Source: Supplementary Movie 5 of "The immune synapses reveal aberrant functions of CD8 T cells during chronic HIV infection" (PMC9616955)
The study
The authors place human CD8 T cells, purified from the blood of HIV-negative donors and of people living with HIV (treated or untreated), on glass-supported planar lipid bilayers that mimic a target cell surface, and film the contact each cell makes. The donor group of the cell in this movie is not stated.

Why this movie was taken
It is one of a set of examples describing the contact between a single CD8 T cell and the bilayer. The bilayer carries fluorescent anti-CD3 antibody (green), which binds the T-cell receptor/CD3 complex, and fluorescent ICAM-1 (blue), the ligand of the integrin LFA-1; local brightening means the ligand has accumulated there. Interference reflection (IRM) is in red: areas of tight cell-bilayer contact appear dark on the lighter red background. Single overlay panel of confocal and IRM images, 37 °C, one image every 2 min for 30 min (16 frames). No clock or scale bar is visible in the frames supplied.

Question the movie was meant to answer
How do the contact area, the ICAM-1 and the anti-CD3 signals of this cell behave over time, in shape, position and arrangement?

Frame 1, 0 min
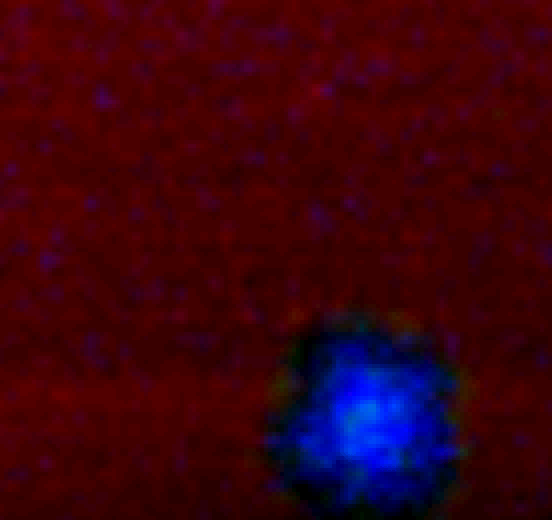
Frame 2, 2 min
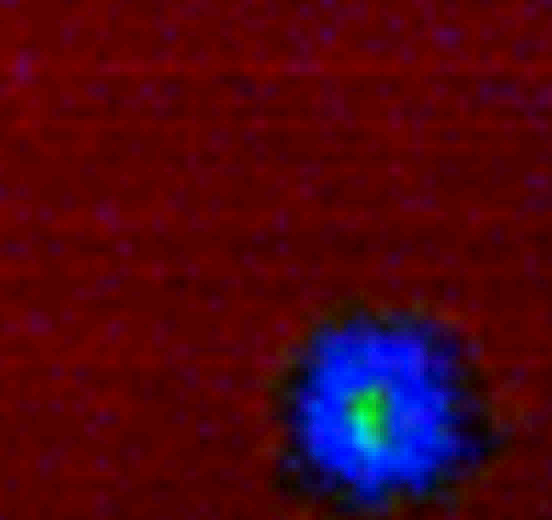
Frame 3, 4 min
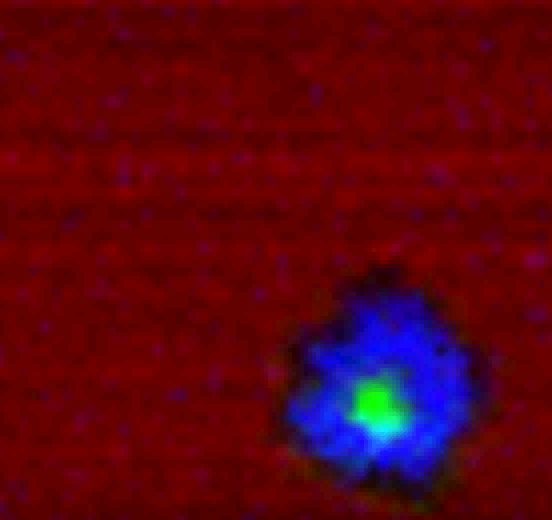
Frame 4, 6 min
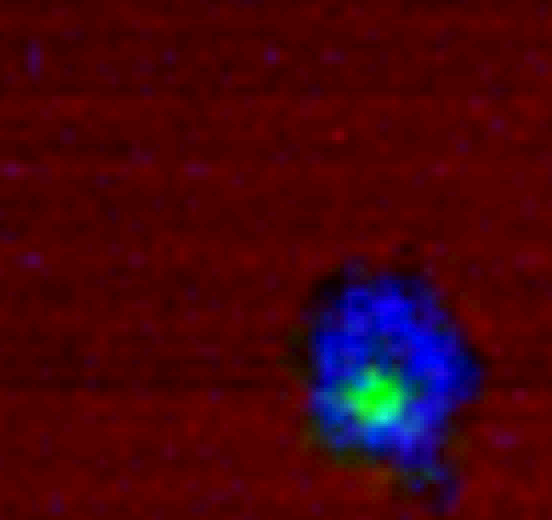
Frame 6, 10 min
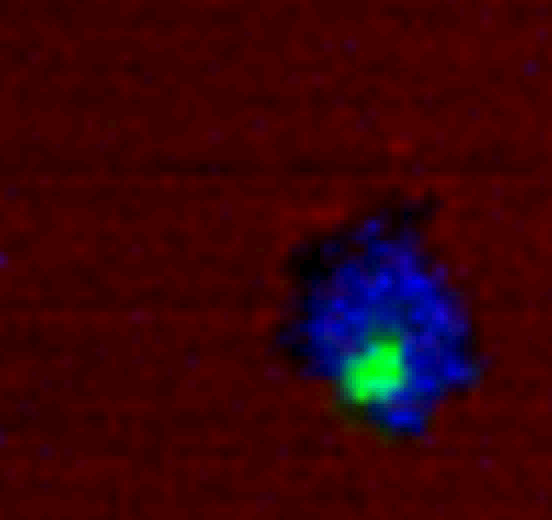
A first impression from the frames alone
Late front spreads onto untouched bilayer without visibly engaging new anti-CD3. At 0-2 min weak anti-CD3 signal covers the whole contact out to its rim. At 26-30 min the cell makes large, dark (tight) contact on bilayer it had not touched in any frame, yet no anti-CD3 rise is visible there, and the cluster does not obviously grow. In other work T cells keep forming peripheral TCR microclusters in new lamellipodia. Inference: the free surface TCR pool may be used up, in the cluster or by internalisation, or TCR may be kept out of the front, so the cell could be crawling on stored rather than renewed TCR engagement. Alternatives are local depletion or bleaching of the antibody, or an early diffuse signal that was partly cell autofluorescence.

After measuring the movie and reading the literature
Crawling T cell's new front shows no anti-CD3
When this one killer T cell starts to crawl, its new front presses tightly onto fresh surface without visibly gathering the T-cell-receptor antibody, but the paper already plots that layout for this cell, and the signal in new contact was lost about 15 minutes before the crawl, so the movie cannot show that receptors are used up.

What cannot be tested comes first: no raw intensities, no separate receptor label, and free antibody clipped to zero throughout. So why the front looks empty is open.

A CD8 T cell lands, builds a bull's-eye, then at about 26 min breaks symmetry and crawls left. The first reader noticed that the new front makes tight contact on fresh bilayer yet shows no anti-CD3. In the pixels that is true for this one cell. At 30 min almost half the contact is on new ground, and one native pixel in 1,023 has any green; at landing 1,278 of 1,731 did, with IRM equally dark.

Two parts need changing. First, the front is not where the change happens. Newly gained contact is already empty at 10 min (mean 0.02, from 11.5 at landing), and signal outside the cluster fades across the whole contact, some 15 min before the crawl. Second, the cluster grows: its sum is 21-34% higher at 30 min than at 12-14 min, with a fifth of its pixels saturated. Small green spots also remain beside it late. Both speak, weakly, against an empty receptor pool.

A second kinapse also gives zero green in new contact from frame 5, making 2 of 2 kinapses, though its contact is outlined by ICAM-1 alone and its total green falls about threefold, as bleaching or antibody loss could give. In 2 of 2 non-kinapse cells off-cluster signal persists: a multifocal cell's new contact stays green to 30 min, with a dip at 20-26 min, and a mature synapse keeps signal around its cluster. But free antibody fades strongly in both. Early rim signal also spills beyond tight contact, so the starting level may be overstated.

The best account is ordinary: bound receptor is swept into a cluster that becomes the tail, and the front is a dSMAC-like zone poor in both ligands. Receptor exhaustion or shedding has precedent in CTLs but is untested here.

The source paper shows this layout for this very cell: the Fig. 1c profile, Supplementary Fig. 2c over time and the movie legend naming dSMAC, pSMAC and trailing anti-CD3. Human naive CD8 kinapses leaving an anti-CD3 trail are also published. What is left as new is a time course in two cells. Raw intensities with cell-free bleaching controls and an independent TCR label would test it.

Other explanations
1) Less fluorescent free antibody late (bleaching or depletion) plus the zero clip: about 20% as main cause, likely a contributor. For: free-bilayer anti-CD3 falls 8.5 to 0.1 in Movie 1 and 8.1 to 0.5 in Movie 7; Movie 13 total green falls about threefold. Against: Movie 7 new contact is still green at 30 min (39.6), though it dipped to 22-29 at 20-26 min, and it is another cell, perhaps on another display scale.
2) Surface TCR exhausted or removed (cluster, shedding, internalisation): about 15%. For: new-contact signal is nearly gone by 10 min; TCR shedding with falling surface TCR is known. Against: the cluster still brightens late and spots persist outside it. Free TCR is not labelled, so this is untested.
3) The early rim signal was partly not bound antibody (blur, out-of-focus or cell light): about 5% as main cause. For: in frames 1-3 green 8-24 px outside the dark contact is 29-42% of rim level; Movie 7 frame 2 has green 31.5 against 2.9 at the landing site before IRM darkening or ICAM-1 rise. Against: Movie 7 shows similar spill at a bright rim (about 15 of 55), and frame 2 could be first touches. Needed: unlabelled-antibody bilayer, not available.
4) Front out of focus: disfavoured, IRM is as dark as at landing.

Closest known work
PMC9616955 (source, opened): same cell, same final layout; it does not measure newly gained contact over time.
PMC5775504 (nearest other paper, opened by passages): human naive CD8 kinapses on mobile UCHT1 Fab'/ICAM-1 bilayers shed a trail of UCHT1. Same: CD8 kinapse with anti-CD3 left behind. Differs: image at 50 min; passages seen do not measure new engagement at the front. What is left as new is only the time course of new contact in 2 cells.
PMC7614748 (opened by passages): CTLs shed activated TCR in ectosomes, surface TCR falls and cells detach. Same: the exhaustion idea. Differs: cell targets, fixed samples, no kinapse front.
PMC3421155 (opened by passages): TCR microclusters form as the actin ring spreads; MYH9-depleted cells form microclusters that dissipate without a cSMAC and move more. Differs: mouse CD4, pMHC.
PMC7049817 (opened by passages): activated cells downregulate WASP, the synapse unravels and motility resumes. No anti-CD3 front measurement in passages seen.
PMC7177831 (opened by passages): CTLs on anti-CD3 bilayers, CD3 cluster size and dwell depend on dose; no kinapse front in passages seen.

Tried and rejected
Red-only masks at one fixed threshold failed in Movie 7; redone with smoothed red against local background. The first Movie 7 mask used green itself and was biased, so its new-contact numbers are not used. Red specks as drift landmarks: inconsistent between frames. Pre-contact glow in Movie 1: frame 2 is 10.5 against a null of 8.5 +/- 0.8, too weak to use. Bleaching control inside this movie: impossible. The halo outside the contact is not taken as proof of autofluorescence, because Movie 7 shows similar spill.

